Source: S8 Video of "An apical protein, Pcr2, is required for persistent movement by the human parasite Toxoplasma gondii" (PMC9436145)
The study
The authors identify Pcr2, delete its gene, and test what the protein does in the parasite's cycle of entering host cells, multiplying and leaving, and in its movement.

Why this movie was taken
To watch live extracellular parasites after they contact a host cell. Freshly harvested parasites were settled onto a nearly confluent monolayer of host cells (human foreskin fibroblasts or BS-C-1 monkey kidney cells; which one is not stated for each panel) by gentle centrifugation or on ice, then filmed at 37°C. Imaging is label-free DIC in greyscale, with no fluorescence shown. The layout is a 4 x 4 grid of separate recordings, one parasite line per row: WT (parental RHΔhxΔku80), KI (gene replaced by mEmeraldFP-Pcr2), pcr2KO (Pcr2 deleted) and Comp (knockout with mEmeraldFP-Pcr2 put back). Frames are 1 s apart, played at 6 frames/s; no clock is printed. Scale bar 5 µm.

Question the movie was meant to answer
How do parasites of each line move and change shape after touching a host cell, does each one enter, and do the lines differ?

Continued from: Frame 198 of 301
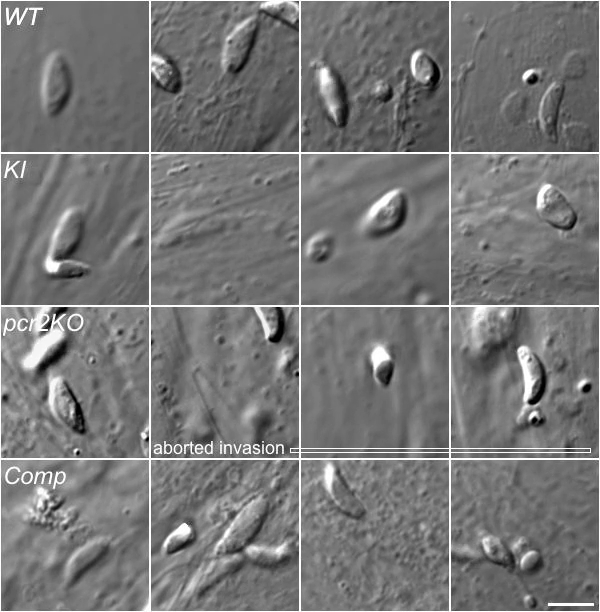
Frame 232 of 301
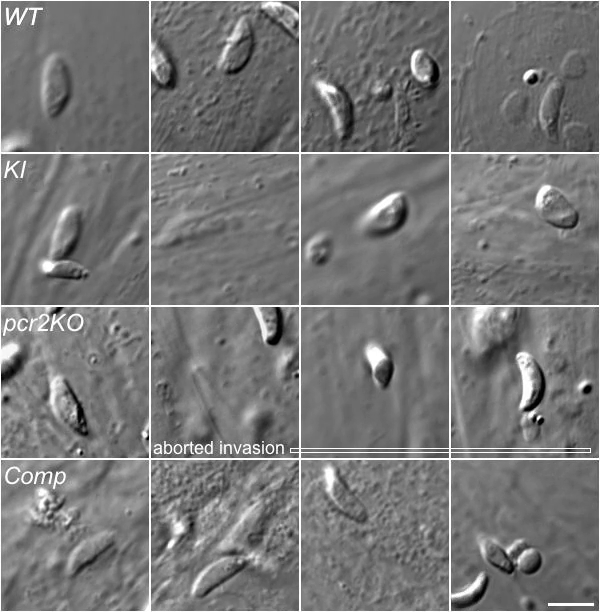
Motility continues outside host cells, but contact does not visibly become penetration during these 34 s. The third-panel knockout remains a compact teardrop, rocking and lengthening slightly before shortening again. Without a travelling neck, this is probably tipping about an anchored end, not renewed entry. The second and fourth knockouts stay outside and nearly still.

The unannotated knockout's companion swings from oblique to nearly level, then slides away along its length, again showing that the motor works without Pcr2. The parasite it leaves behind keeps its place and spindle shape, as the enclosed WT and KI parasites do, which agrees with its slow entry earlier.

Pcr2-expressing parasites also move without entering: the WT crescent repeatedly tilts and swings around a restricted site, and a complemented parasite curls around its cluster, then glides away as a sharp crescent. The extracellular KI parasite stays against its internalized neighbour without progressing. In another complemented panel, refocusing obscures whether one parasite changed sides of its group.

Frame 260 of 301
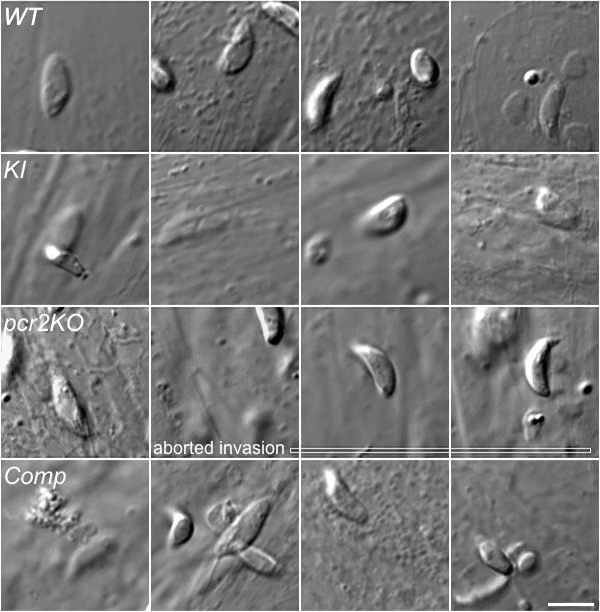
The pcr2KO parasites still have strong motility, and one may be making another attempt at contact. The fourth-panel knockout moves about 4 µm onto its debris within 5 s, returns just as quickly, then swings upright. Its upper end draws into a thin, sideways tip about 1 µm long, which hardly lengthens over the last 9 s while the body stays a full crescent. This could be an apical end caught at a host contact that cannot be converted into inward pulling, but a membrane tether fits equally well, and no junction moves along the body.

The third-panel knockout lengthens from a teardrop to a crescent of about 7 µm. Its upper half is blurred before it sharpens, supporting tipping down onto the host rather than withdrawal.

The WT crescent keeps swinging around its site. A complemented parasite moves from one side of its cluster to the other within about 9 s, then stays there; refocusing obscures its outline, so entry cannot be judged.

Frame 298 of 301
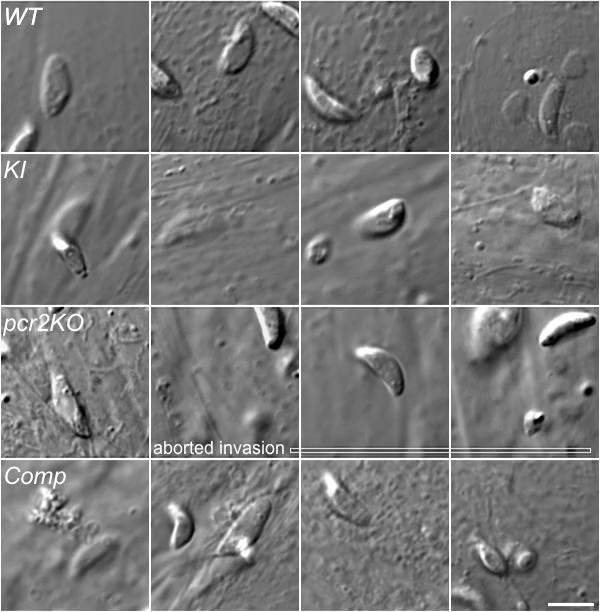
The fourth-panel pcr2KO parasite gives up its contact without entering. It first shortens to a compact, blurred and probably upright form with the thin sideways tip still visible. It then lengthens into a crescent, moves off and lies about 5 µm away with no tip. The attachment was therefore temporary, though whether it was a caught apical end or a membrane tether stays unresolved. The third-panel knockout swings nearly level and partly back around its blurred upper end, and the second barely moves. As the recording closes, all three remain outside with no constriction, while the motor still works in at least two. This fits a failure to sustain inward pulling, seen directly in the second and third panels and probable in the fourth.

Motility without entry is not unique to the knockout: the WT crescent keeps pivoting around one site, and the extracellular KI parasite rocks against its neighbour. A complemented parasite shrinks to a bright spot beside its cluster, probably tipping upright. Internalized parasites stay quiet.

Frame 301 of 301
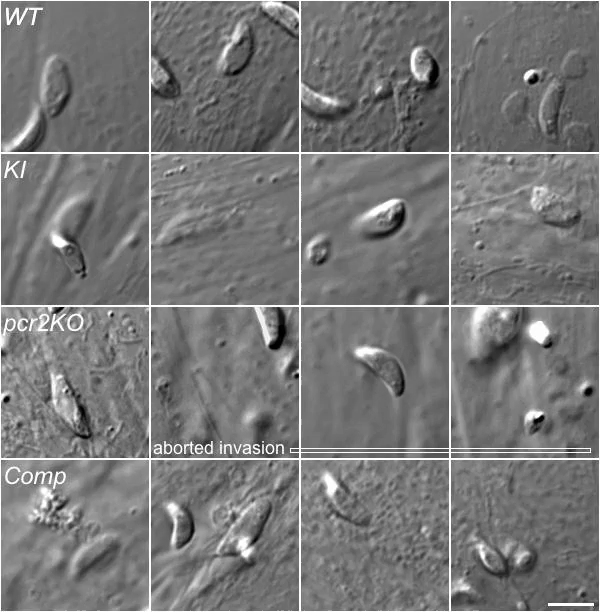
The fourth-panel pcr2KO parasite ends the recording by tipping upright on one anchored end, again showing that its motor and adhesion can act together without Pcr2. It lies as a full crescent for the first second, then foreshortens over about 2 s to a compact, bright form about 2 µm long, while the end nearest the large rounded body stays in place. At the 0.3–0.4 µm/s seen during WT and KI entry, a 6 µm parasite could not have gone inside this fast, and no neck forms. The second- and third-panel knockouts hold still outside.

WT parasites outside keep gliding: one crescent advances about 2 µm until its tip meets a neighbour judged internalized, and another swings more level as it slides away. Most internalized parasites stay quiet.

Across the movie, the lines differ not in whether parasites can move or form a neck, but in whether steady passage follows: completed within about 20 s by most WT, KI and complemented parasites seen entering, slowed to over 30 s in one knockout, and abandoned in the two knockouts where a neck was clear, with a third probable.

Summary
A tachyzoite grips its substrate with secreted adhesins and pulls on them with actomyosin. The same motor is thought to draw it through a host-anchored moving junction during entry. At 0 s most parasites in all four lines lay outside as crescents, then glided, pivoted and flipped, including those without Pcr2. From about 17 s a WT parasite passed through a neck and was in by 36 s; a second followed at 27–45 s at roughly 0.3 µm/s, and two more by about 60 s. All four KI parasites finished by about 57 s. One complemented parasite entered at 29–46 s, another by 57 s, and a third more slowly by about 85 s. Without Pcr2, one parasite began entry at 18 s at a normal rate, slowed with about 2 µm outside, and finished only at about 50 s. Another held 2 µm beyond its neck for 14 s, then lost the neck (68 s) and left. A third held about 2.5 µm inside from 110 s, pulled in slightly more, then withdrew at 155–158 s. The fourth shortened twice against debris without entering. Pcr2 therefore probably helps sustain inward pulling rather than start it.

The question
Largely answered for these chosen panels. All lines move and change shape abruptly on contact. In every WT and KI panel a parasite shows steady passage and ends inside (WT frames 18–61; KI 37–58), and so do three complemented parasites (frames 30–85); the fourth complemented panel is obscured by rounded bodies and refocusing. Of the knockouts, one enters slowly (frames 19–54), and two clearly abort (second panel, 54–76; third, 108–159). In the fourth the shortened, sharply focused body (frames 37–57 and 71–124) suggests partial entry, but no neck is visible. Some Pcr2-expressing bystanders also stay outside. Sixteen selected recordings cannot give frequencies, and vacuole sealing is not resolved.

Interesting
1. Knockouts start entry normally and then stall, with about 2–2.8 µm inside in the two that abort and about 2 µm still outside in the one that enters. Parasites with disabled actomyosin also start normally, stall about when the nucleus reaches the junction, and sometimes abort (PMC6893294). Pcr2 loss may therefore interrupt motor force, or the junction may lose anchorage. The stalls are fairly certain; the cause is not. Imaging RON4, F-actin and the nucleus in live knockouts would separate these.

2. The third-panel knockout moves in bursts: 2.5 µm in about 3 s, a pause of some 20 s, a smaller advance, another pause, then withdrawal within about 3 s. Fast expulsion suggests stored tension, perhaps from host membrane or the squeezed body, released when pulling lapses. The sequence is clear; the source of force is a guess. Host membrane and actin markers would tell.

3. As the second-panel knockout leaves (about 88–95 s), a thin strand trails from its rear and the body slips back about 1 µm as the strand disappears. It could be a membrane tether able to resist motility. Moderate confidence in the strand, low in its identity. Separately labelled host and parasite membranes would tell.

